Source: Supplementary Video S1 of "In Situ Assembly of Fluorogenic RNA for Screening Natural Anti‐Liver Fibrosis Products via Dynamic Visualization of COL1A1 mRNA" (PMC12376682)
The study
The authors build pairs of RNA probes that assemble into the fluorogenic aptamer Mango II on a target mRNA and light up the dye TO1-Biotin. They use them to follow endogenous collagen COL1A1 mRNA in cultured human hepatic stellate cells (LX-2 line) and to screen natural compounds.

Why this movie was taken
It belongs to the live time-course experiments. LX-2 cells carrying three probe pairs were given 20% FBS (serum) as a stimulus; at 120 min a natural compound (10 µM DHT or PCA) or DMSO as control was added. Which of the three this file shows is not stated. Green: probe/TO1-Biotin signal, with dots representing COL1A1 mRNA. Blue is not explained in the text; it is probably a nuclear stain. Single panel, 17 frames; the printed clock runs from 0 to 160 min, so probably one frame every 10 min. Scale bar 5 µm.

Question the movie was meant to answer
Does the green COL1A1 mRNA signal change in amount, brightness or position over time after serum and after the later addition, and if so when and where?

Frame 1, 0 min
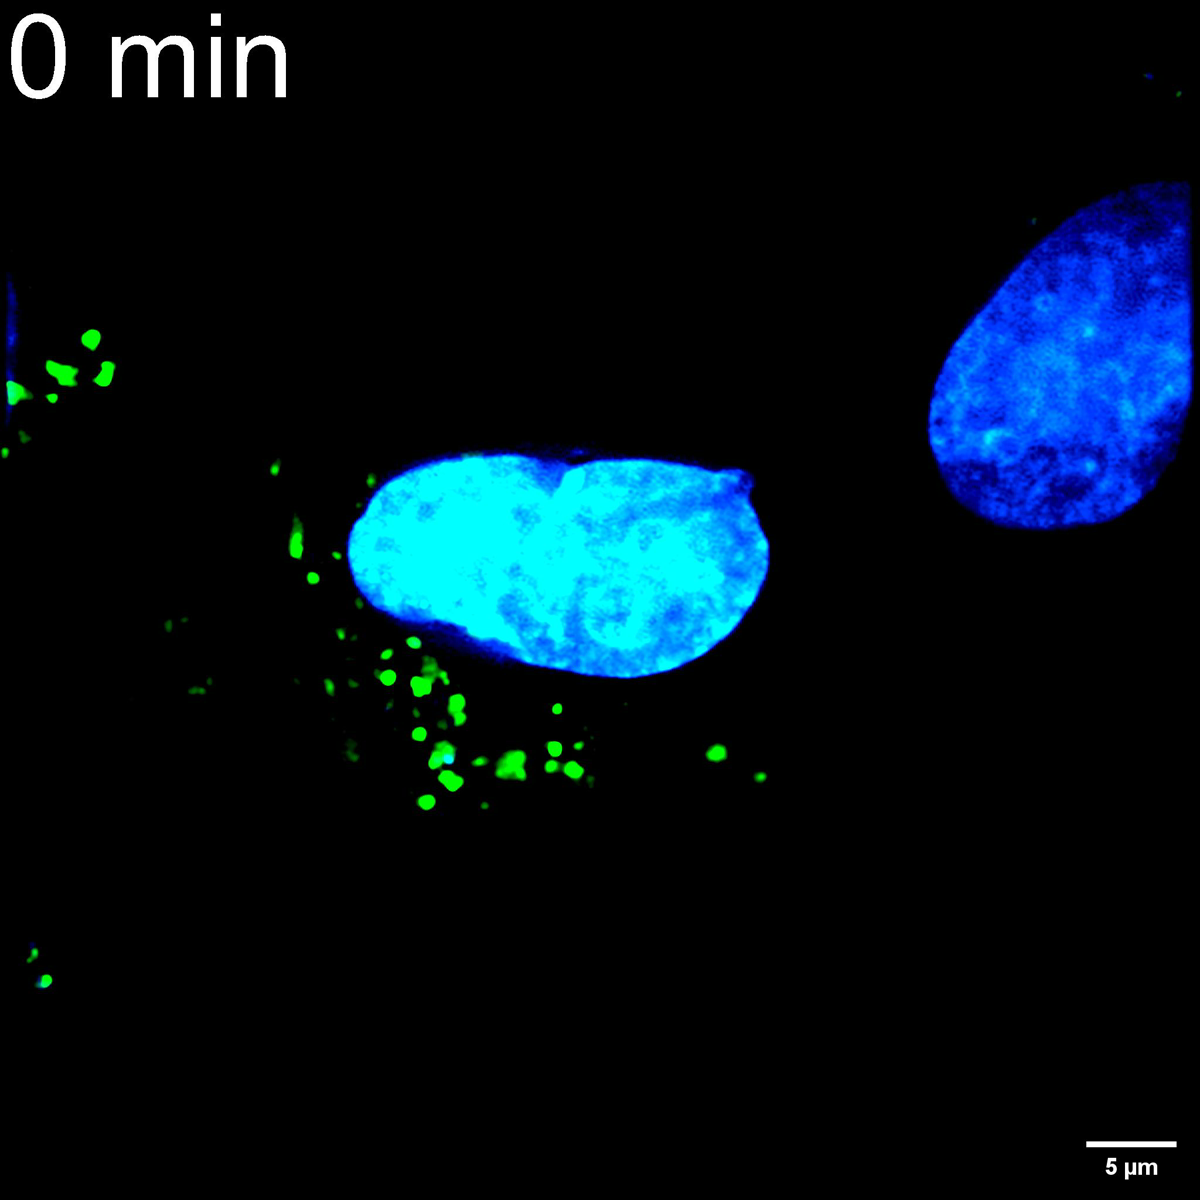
These are LX-2 hepatic stellate cells, the liver cell type that turns into a collagen-secreting myofibroblast during fibrosis. COL1A1 is transcribed in the nucleus, and its mRNA is exported and normally translated at the rough ER, where the collagen I α1 chain enters the secretory pathway. The paired probes assemble Mango II on this mRNA and light up TO1-Biotin, so the signal reports probe-accessible transcript, not collagen protein. Serum carries growth factors that should push the cells toward activation; the later addition, a compound or DMSO, tests whether the mRNA pool then falls.

At the start, the central cell already holds a cytoplasmic COL1A1 signal: about 25 puncta, nearly all along one flank of its nucleus and most within 7 µm of it. This one-sided perinuclear crowding would suit mRNA on the ER, but also probes held in endosomes or lysosomes. A typical punctum is about 0.8 µm across and the largest reach 1.6 µm. Single mRNAs carrying 24 Mango II repeats appear as diffraction-limited foci [PMC7062757], and three probe pairs should give far less light per transcript, so these are probably clusters or probe-filled bodies, enlarged further by saturation. The neighbouring nucleus has almost no puncta around it, so expression or probe loading differs between cells. Both nuclei look like intact interphase nuclei. In the neighbour the nuclear probe-channel signal largely follows the stain, so no transcription site stands out; the central nucleus is too saturated to tell.

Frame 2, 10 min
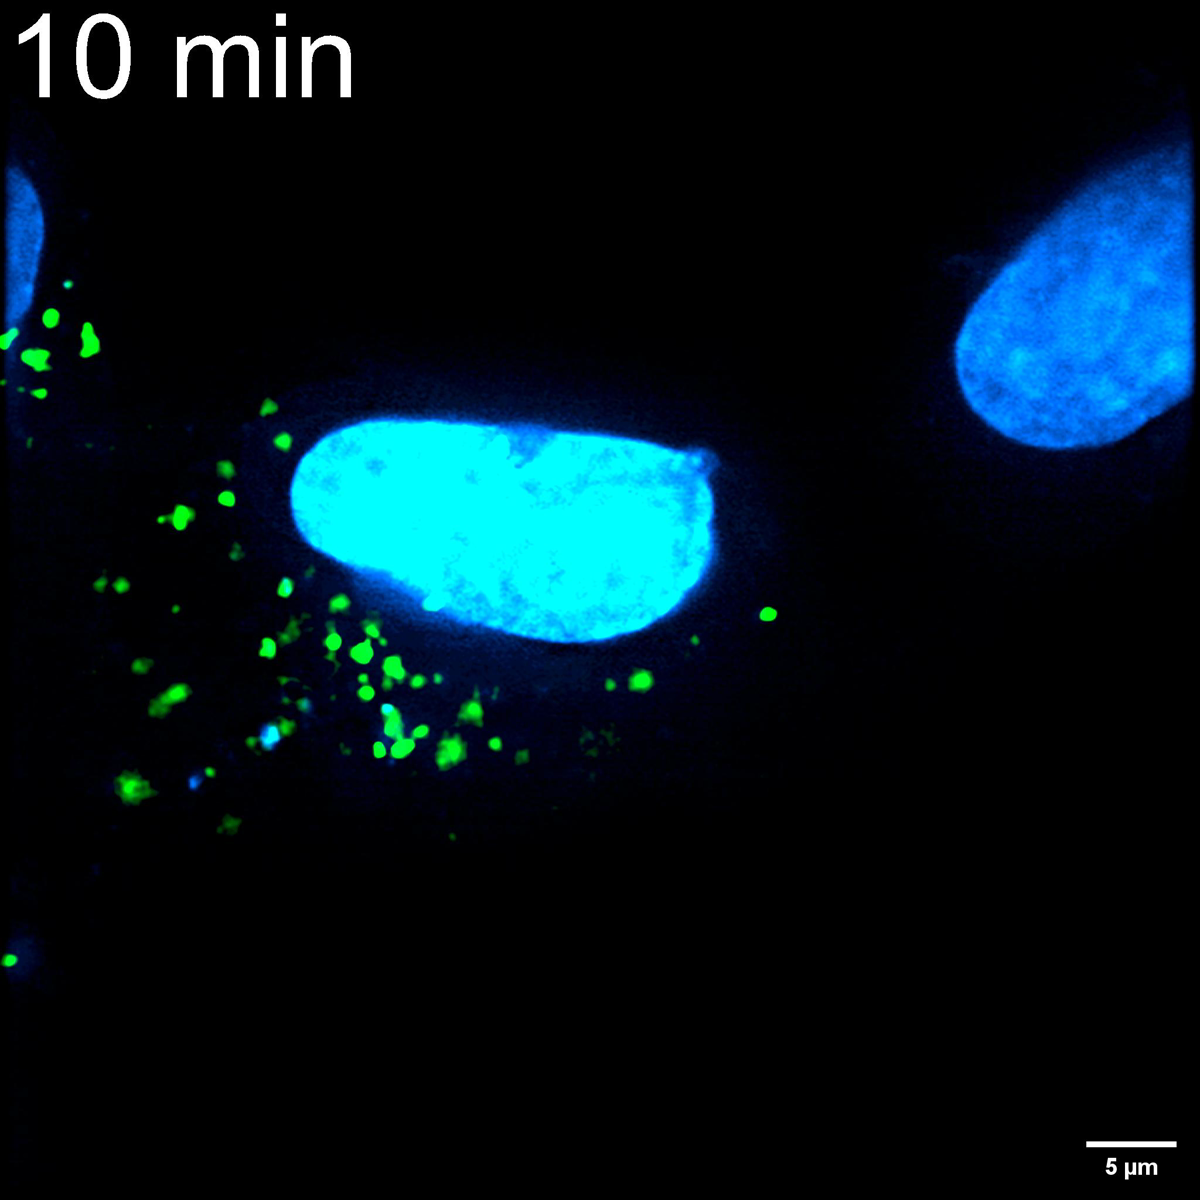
The central cell is moving and its visible COL1A1 signal reaches farther into the cytoplasm. Its nucleus and many of its puncta travel together by about 4 µm, while the neighbouring nucleus moves sideways the other way and a third nucleus comes further into view. Part of the motion is shared and may be drift, but the cell itself has shifted. Larger clusters beneath the nucleus keep their arrangement as they travel, so they probably sit on a slow or anchored structure such as ER or endolysosomes. Puncta along the flank go from about 23 to 30, some up to about 15 µm beyond the nuclear end. Several were faint before; others look new.

Ten minutes is short for serum to drive this through new transcription: at typical elongation rates, copying the roughly 18 kb COL1A1 gene alone would take several minutes, before splicing and export. The image's black level also drops, uncovering haze and dim bodies, so faint puncta cannot be counted as new transcripts. Outward transport, further probe assembly or a focal-plane change could add to this.

A few cytoplasmic puncta also carry the presumed nuclear stain, which keeps vesicular trapping of dye or probe plausible. Separate puncta beside the third nucleus probably belong to that cell. The bare neighbour still shows almost none.

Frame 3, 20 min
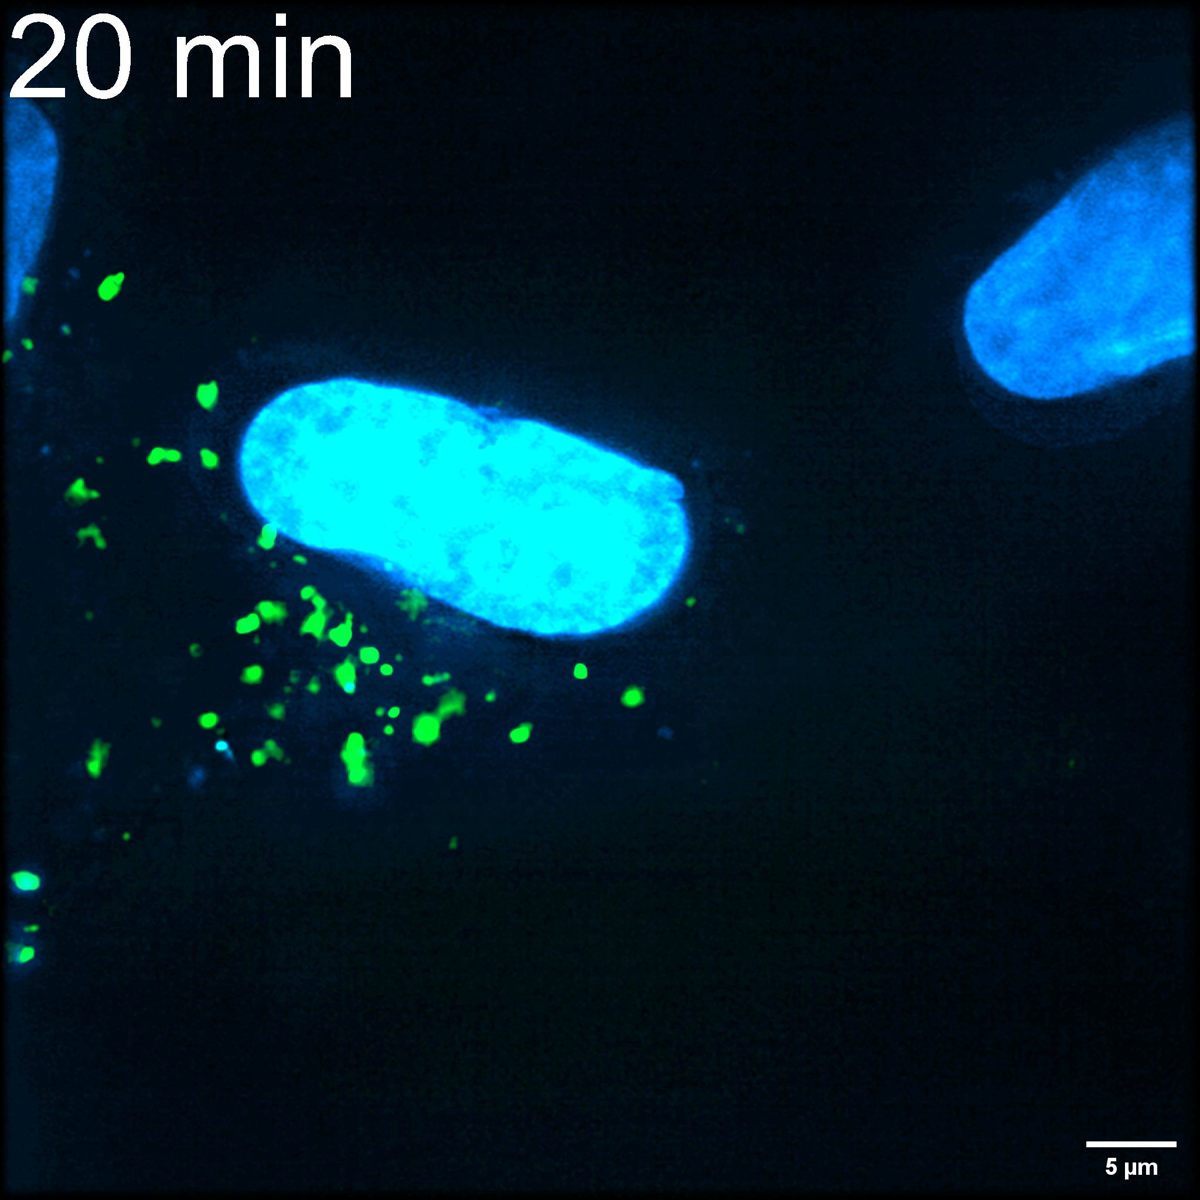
The central cell is repositioning its nucleus, and its COL1A1 puncta become bulkier without becoming more numerous. The nucleus tilts by roughly ten degrees and moves about 3 µm, while the neighbouring nucleus shifts in a different direction, so stage drift alone cannot explain it. Cytoskeletal forces on the nucleus are the probable cause, as in other motile fibroblast-like cells.

The main cluster keeps its place along the same nuclear flank. About 30 puncta lie there, as before, but the area they cover grows by roughly 40%, and many cannot be matched one to one. Some now form larger or elongated bodies, through clustering, more probe per body, defocus or simply overlap in projection. A still lower black level exaggerates their edges a little. This suits cargo moving on microtubules or remodelling ER and endolysosomes, at a fixed perinuclear address.

Far from the nucleus, near the field edge, puncta carrying both probe signal and the presumed nuclear stain are now clearer. This keeps vesicular trapping plausible, though their parent cell is uncertain. More mRNA per body is possible, but a serum-driven rise cannot be claimed yet.

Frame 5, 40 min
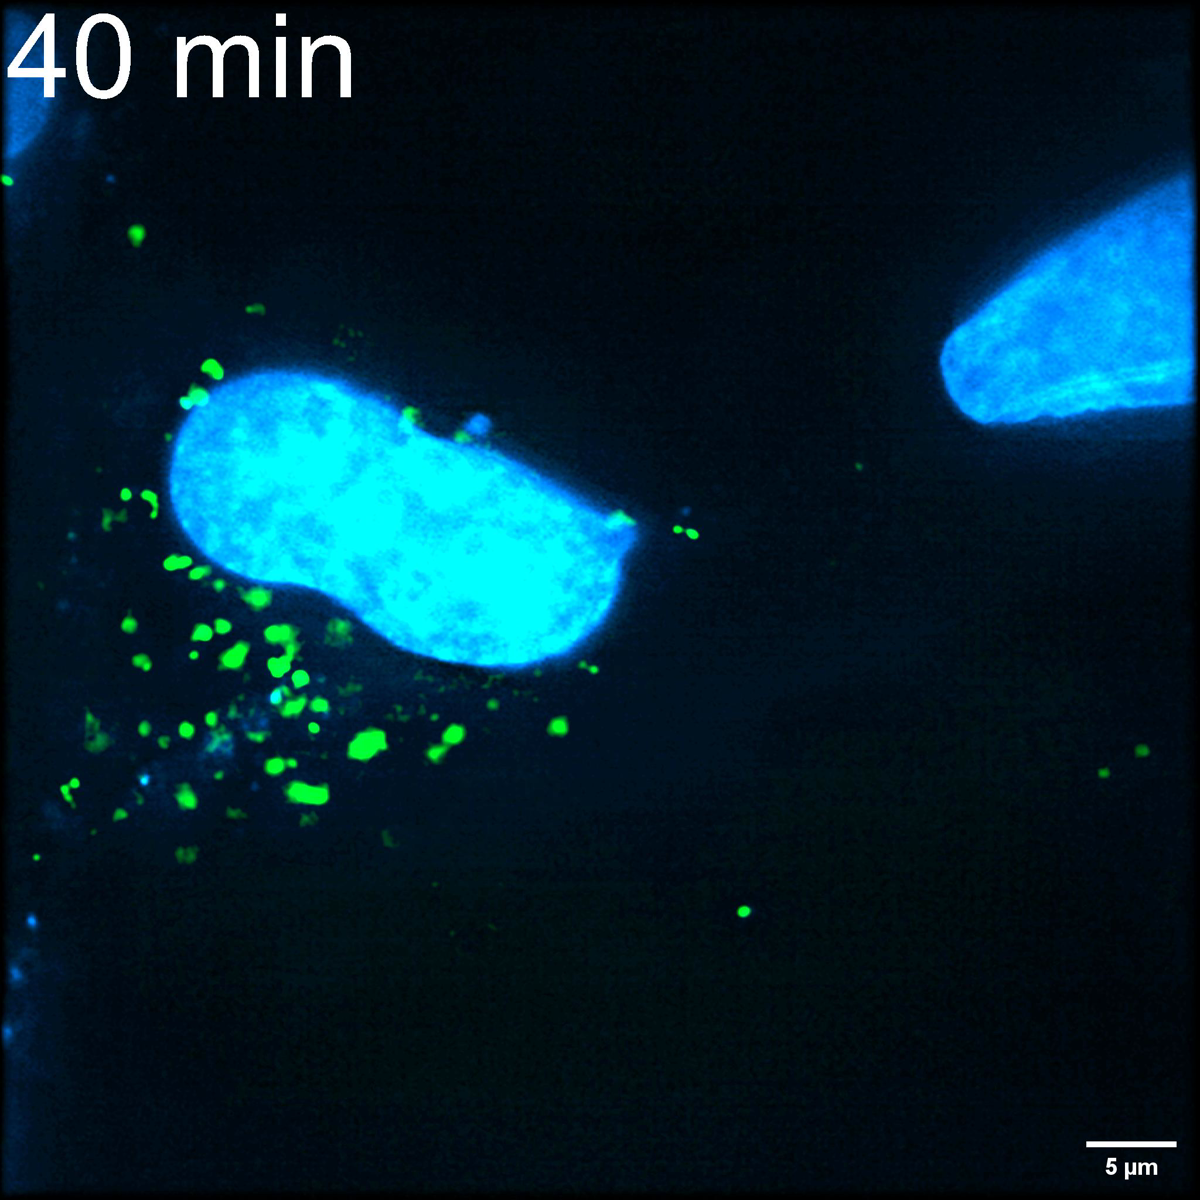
The central cell keeps its COL1A1 signal as a largely persistent perinuclear system that travels with the nucleus. Several large clusters and one punctum also carrying the presumed nuclear stain hold their arrangement while moving about 3-4 µm with it. Lasting 20 minutes, these look like clusters held on or in organelles, ER or endolysosomes, rather than freely diffusing mRNA. The neighbouring nuclei move differently, so drift is at most part of this.

The nucleus is also bending: its flank facing the puncta becomes more concave, perhaps pressed by a centrosome- and organelle-rich region or by cytoskeletal tension. A small stained body now sits against the opposite flank; a nuclear bleb, micronucleus or stained vesicle could explain it.

A few puncta now lie around previously sparse sides of the nucleus and far out, where their parent cell is uncertain. This is a modest spread, which transport or focus could produce, and not yet evidence of serum-induced transcription.

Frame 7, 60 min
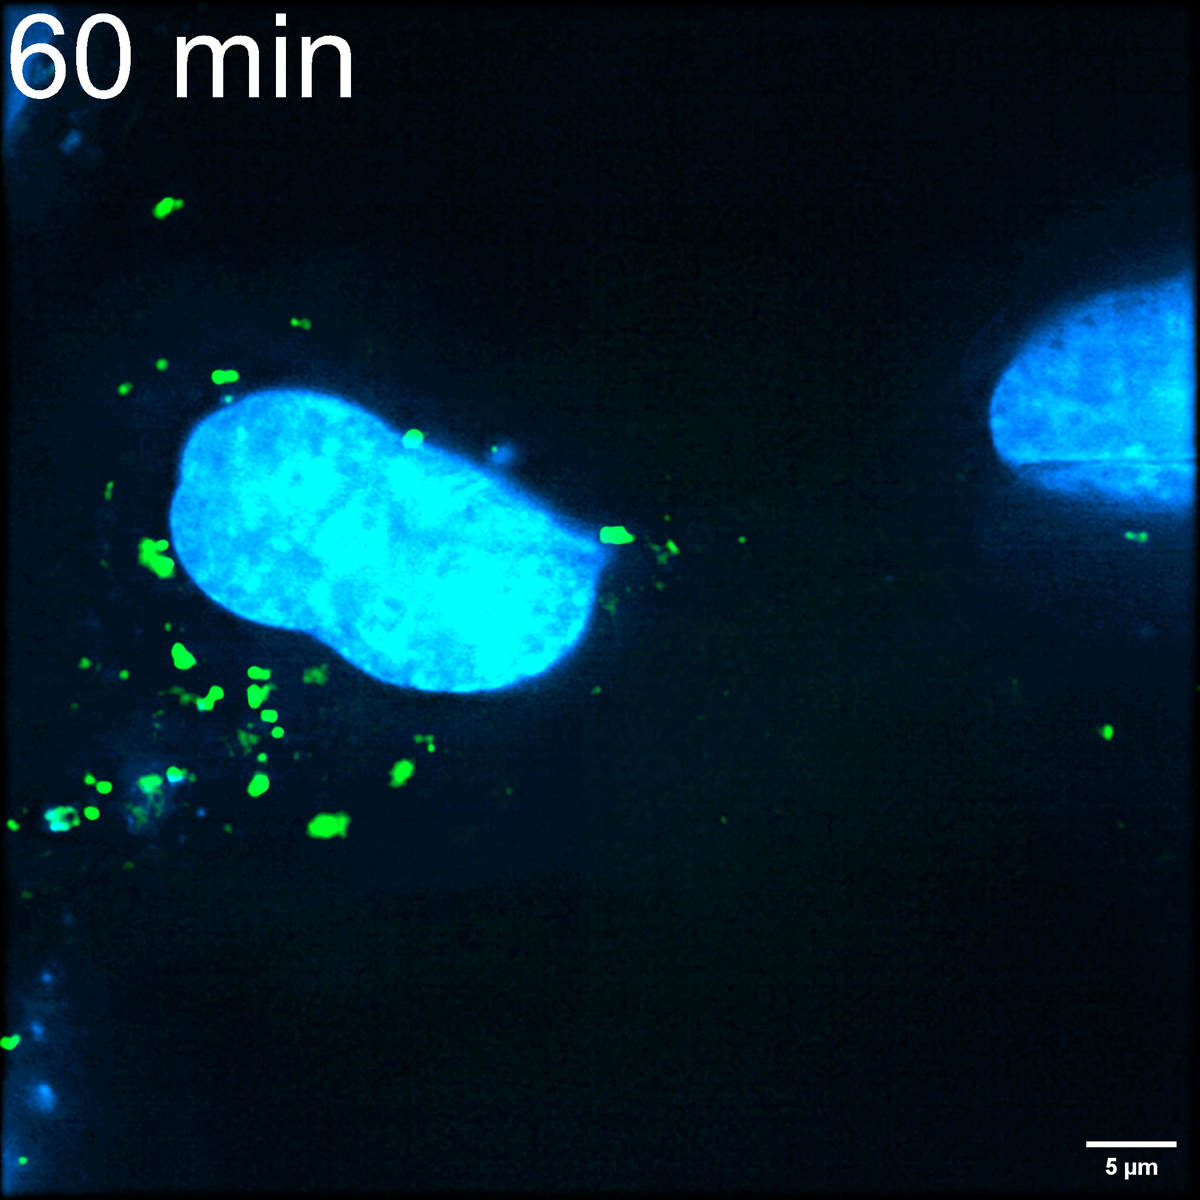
An hour into serum, the central cell's COL1A1 signal is falling back. Along the nuclear flank, puncta drop from about 40 to 25 and the area they cover shrinks by about a third over twenty minutes, in both ten-minute steps, to roughly its 10-minute level. A short chain of clusters below the nuclear concavity survives, shifting about 2 µm with it, so part of the field stays anchored. Nuclear brightness hardly changes, which argues against a display change or general bleaching. Merging of mRNA-bearing or vesicular clusters, loss of focus or RNA turnover could explain the decline; no compound has been added yet.

On the outer side of this field, probe signal and presumed nuclear stain now share irregular bodies 1-2 µm across. This strengthens the case that some probe sits in endolysosomes, though cell ownership there is uncertain.

The neighbouring nucleus moves several µm and rounds, and its faint folds become one sharp crease. Probably its lamina is buckling as cytoskeletal tension changes, although a tilt could contribute. A punctum pair now lies beside it, too little to show induction.

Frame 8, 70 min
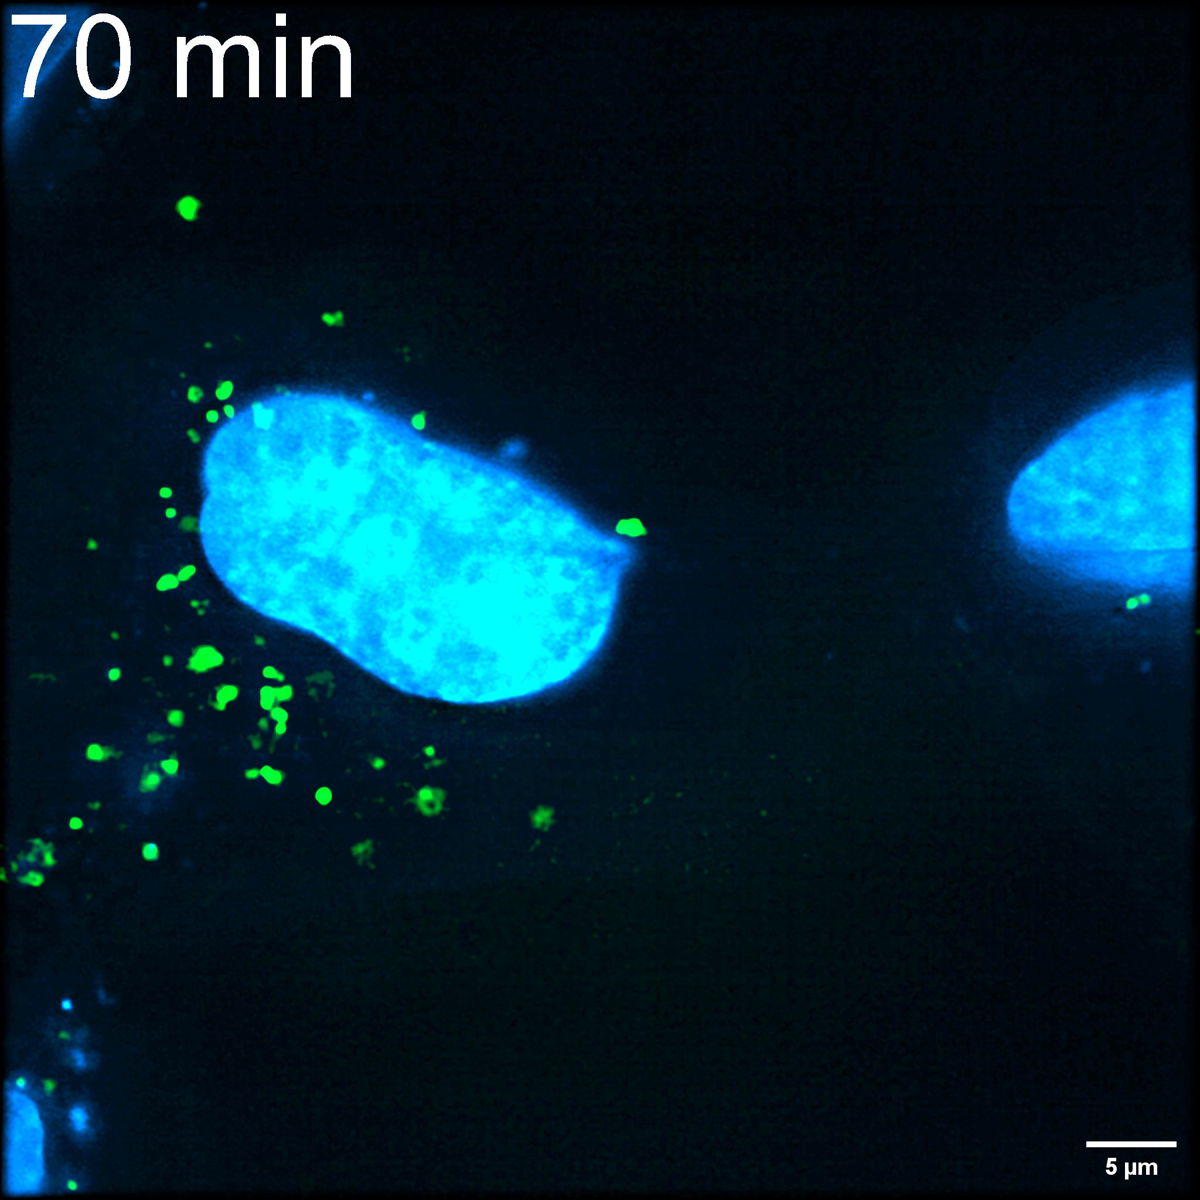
The central cell's COL1A1 field rearranges but does not regain what it lost. Small puncta reappear along the near end of its nucleus and the chain below the concavity persists, yet the area the flank puncta cover stays at about 20 µm², still a third below its 40-minute value. The thinning was therefore not just a momentary flicker; clustering, mRNA or probe turnover, and focus all remain possible. At 70 min serum-induced transcripts could plausibly arrive, but nothing here shows induction.

Some clusters now look granular or ring-like, about 1-2 µm across. Probe on or inside vesicles would fit, but defocused or loosened clusters could look similar.

The small stained body and the punctum at the nuclear tip stay beside the central nucleus. Their 1-2 µm shift is shared with surrounding puncta and may be drift, so it does not show that they are tethered to the nucleus.

The neighbouring nucleus, however, travels about 5 µm sideways, and its crease softens, as if the buckled lamina is relaxing or tilting. Its punctum pair follows most of the way, supporting that it belongs to this cell. A fourth nucleus appears at the field edge, with stained bodies a few µm away that therefore probably belong to another cell.

